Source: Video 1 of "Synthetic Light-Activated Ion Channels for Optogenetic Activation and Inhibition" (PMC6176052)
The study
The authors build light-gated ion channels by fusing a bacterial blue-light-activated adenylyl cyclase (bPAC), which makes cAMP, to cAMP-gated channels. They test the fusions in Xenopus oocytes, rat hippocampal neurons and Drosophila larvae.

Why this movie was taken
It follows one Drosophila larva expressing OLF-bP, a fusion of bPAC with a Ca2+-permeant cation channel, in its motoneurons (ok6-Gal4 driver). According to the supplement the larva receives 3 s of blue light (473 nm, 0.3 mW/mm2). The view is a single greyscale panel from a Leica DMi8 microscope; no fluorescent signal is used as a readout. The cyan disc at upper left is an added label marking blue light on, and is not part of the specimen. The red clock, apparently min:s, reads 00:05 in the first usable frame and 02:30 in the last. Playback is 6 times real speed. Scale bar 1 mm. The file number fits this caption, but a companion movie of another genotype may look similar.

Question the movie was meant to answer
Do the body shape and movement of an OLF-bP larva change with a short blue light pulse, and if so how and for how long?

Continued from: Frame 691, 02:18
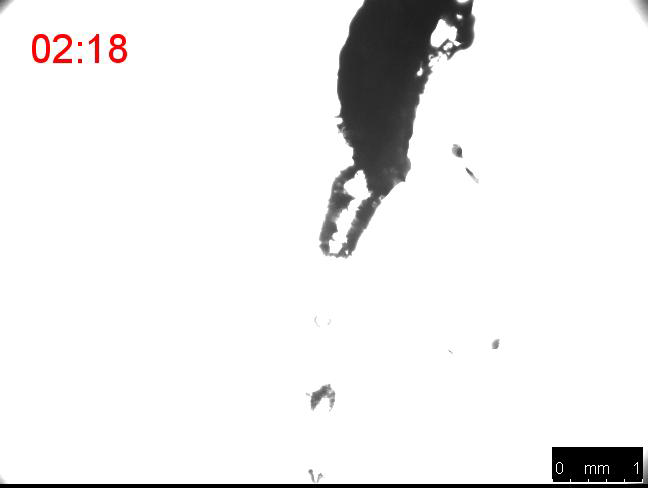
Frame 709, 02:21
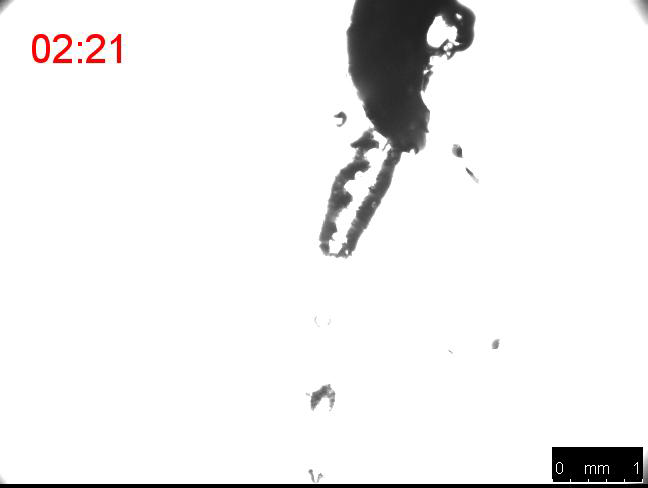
The larva pulls its tail forward in its largest step since the light pulse, so its motor circuits can again drive the hind segments strongly. The tail tissue advances about 0.5 mm in between three and four seconds, against 0.15 mm in a similar time before 02:17. About 0.35 mm of this comes before 02:20; a pause of about a second and then a smaller, quicker pull follow. It is still much slower than the early strides, which carried the tail 0.6-0.7 mm in under half a second.

The tail also swings about 0.3 mm toward the cap side, and that flank curves inward while the opposite one stays smooth and convex. Cap-side muscles have probably stayed more active, carrying the bend from 02:18 into the hind body. The fluid film keeps its place and lengthens, and a fragment left beside the outer flank shows that some of its jagged edge was adhering fluid.

Falling cAMP could explain the stronger step, though release from sticky fluid could also help. With the head outside the view, a complete stride and restored body length remain unproven.

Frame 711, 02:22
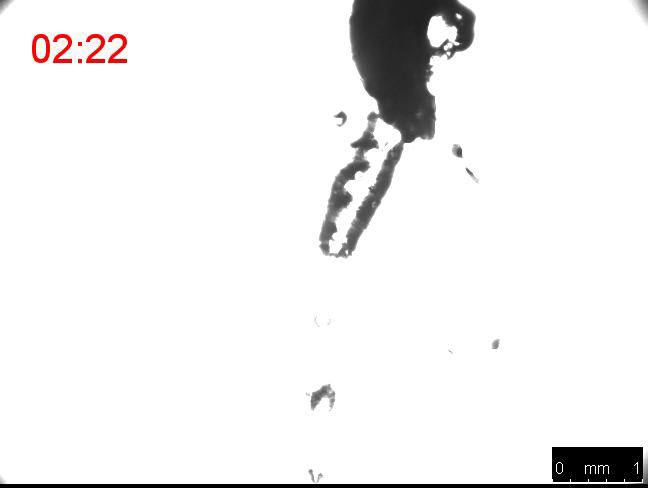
The larva continues the new pull with a quick burst, and the tail comes further free of the fluid film behind it. In about 0.4 s the tail advances roughly 0.15 mm and shifts about 0.1 mm more toward the cap side. That is about 0.5 mm/s, some three times the average pace of the whole preceding step, which contained a pause, though still well below the early steps of 0.6-0.7 mm in a similar time. The pale spot near the tail moves with it by about the same amount, so this is body tissue moving, not just fluid peeling away. A short, fast pull after a pause suggests a discrete burst of motoneuron firing rather than a slow creep.

The outer side of the tail pulls off its strand of film, which explains much of its narrower look. A shallow notch now breaks the smooth outer flank just ahead of the tail, perhaps because longitudinal muscles there are joining the cap-side ones, although loss of fluid could also expose a fold. The cap-side curve persists.

The cap barely moves, and the front is out of view, so this could be part of a forward wave or simple shortening. Recovery as cAMP falls remains plausible, but a sudden release of sticky film could also make the tail jump.

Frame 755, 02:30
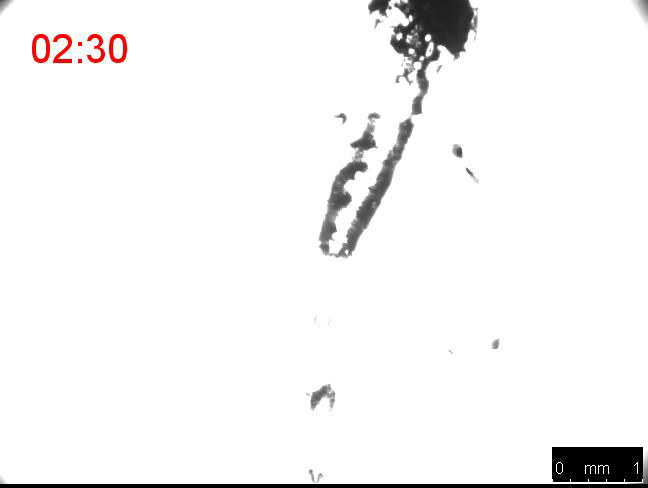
The larva is crawling again, hauling its hind body almost out of view about 2 min 20 s after the light went off. The tail barely moves until 02:24, then advances in three separate pulls, each about 0.3-0.5 mm, starting roughly two to three seconds apart with pauses between. These are smaller and several times slower than the early 0.6-0.7 mm steps, which came about a second apart, though fluid blurs the tail's edge in the last pull. Stop-and-go pulls fit separate bursts of motoneuron activity rather than constant tonic drive, so a crawling rhythm may be back at less than its normal rate of about one stride per second (PMC9199175). Stretching and snapping of sticky film could also make motion jerky.

The tail has now advanced about 2 mm since 02:12, too far for a 2.8 mm body simply to gather toward a fixed head, so the front must have advanced too. This weakens the simple-shortening alternative in earlier notes. The strands and foamy patch left behind are probably adhering fluid.

Falling cAMP, with channels closing, probably lets rhythmic circuits regain control. Recovery of full length remains unproven because the head is out of view, and a control genotype is needed to attribute the slow recovery to OLF-bP.

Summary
A larva crawls by firing motoneurons in sequence, so that waves of muscle contraction squeeze a fluid-filled body. OLF-bP should disrupt this: light makes cAMP, which opens a cation channel and depolarises many motoneurons together. None of these molecular steps is visible here.

In the dark, from 00:00 to 00:05, the larva crawled in at about 0.6 mm/s, close to the wild-type 0.64 mm/s (PMC9199175). At light onset it was slender, with about 4 mm in view. It still strode and turned at 00:06, but recovered less length after each step, and reached about 2.8 mm just before the light ended. It stopped and stayed folded until 00:19, relaxed to about 3.5 mm by 00:25, then refolded from front to back and was short again by 00:37. After a weak step to 00:40, its trunk stayed mostly contracted for over a minute while the head kept reaching, withdrawing and swinging. Slow forward movement returned around 02:00, fast bends at 02:08 and 02:18, and stop-and-go tail pulls from 02:18. By 02:30 the larva had nearly left the view. Decaying cAMP probably explains the slow return.

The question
Yes, both change. Body shape goes from at least 4 mm and slender (00:05) to about 2.8 mm, broad and lobed, within about three seconds of light: a shortening of roughly 30%. Crawling stops by about 00:09, and the effect outlasts the light: the body is still only about 3.0-3.1 mm at 01:55-01:58, with slow advance from about 02:00 and clear but slower crawling by 02:30. Locomotion was therefore impaired for roughly two minutes, although the contraction was not continuous. Recovery of full length is not shown, because the head leaves the view. The dark baseline makes handling an unlikely cause of the stop. Two companion movies help: nine OLF-bP larvae given 1 s of light shorten by about a quarter, nearly stop, and regain speed over two to three minutes, whereas an SthK-bP larva given 0.6 s stops while long and smooth. Blue light alone therefore does not shorten every larva, but SthK-bP silences motoneurons and could hide a reflex, and pulse lengths differ, so a light-treated larva without the construct is still needed.

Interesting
First, the contraction released and returned in darkness (2.8 to 3.5 to 2.8 mm, 00:19-00:37), and the folds returned from front to back, opposite to a forward crawling wave. The length change and order are clear; the cause is not. Transmitter depletion, depolarisation block or central bursts could explain it. Muscle recordings with cAMP or Ca2+ imaging, with and without central input, would help.

Second, the head never stopped for long: it reached out about nine times between 00:38 and 00:51 while the trunk stayed folded, and side bends returned before strong forward steps. This may reflect stronger patterned commands to the front, uneven channel expression or faster local recovery. Tracking segments in many freely crawling larvae, while mapping OLF-bP levels, would test this.

Third, fluid with bright spots gathered at the probing head from about 00:51, and tissue later slid past it. A droplet or bubble is likely, but its source is not shown. Similar fluid collects at the head of the smooth SthK-bP larva, so strong body contraction is not required. Side-view imaging of dye-fed larvae would show whether it is gut fluid or film swept up by the head.

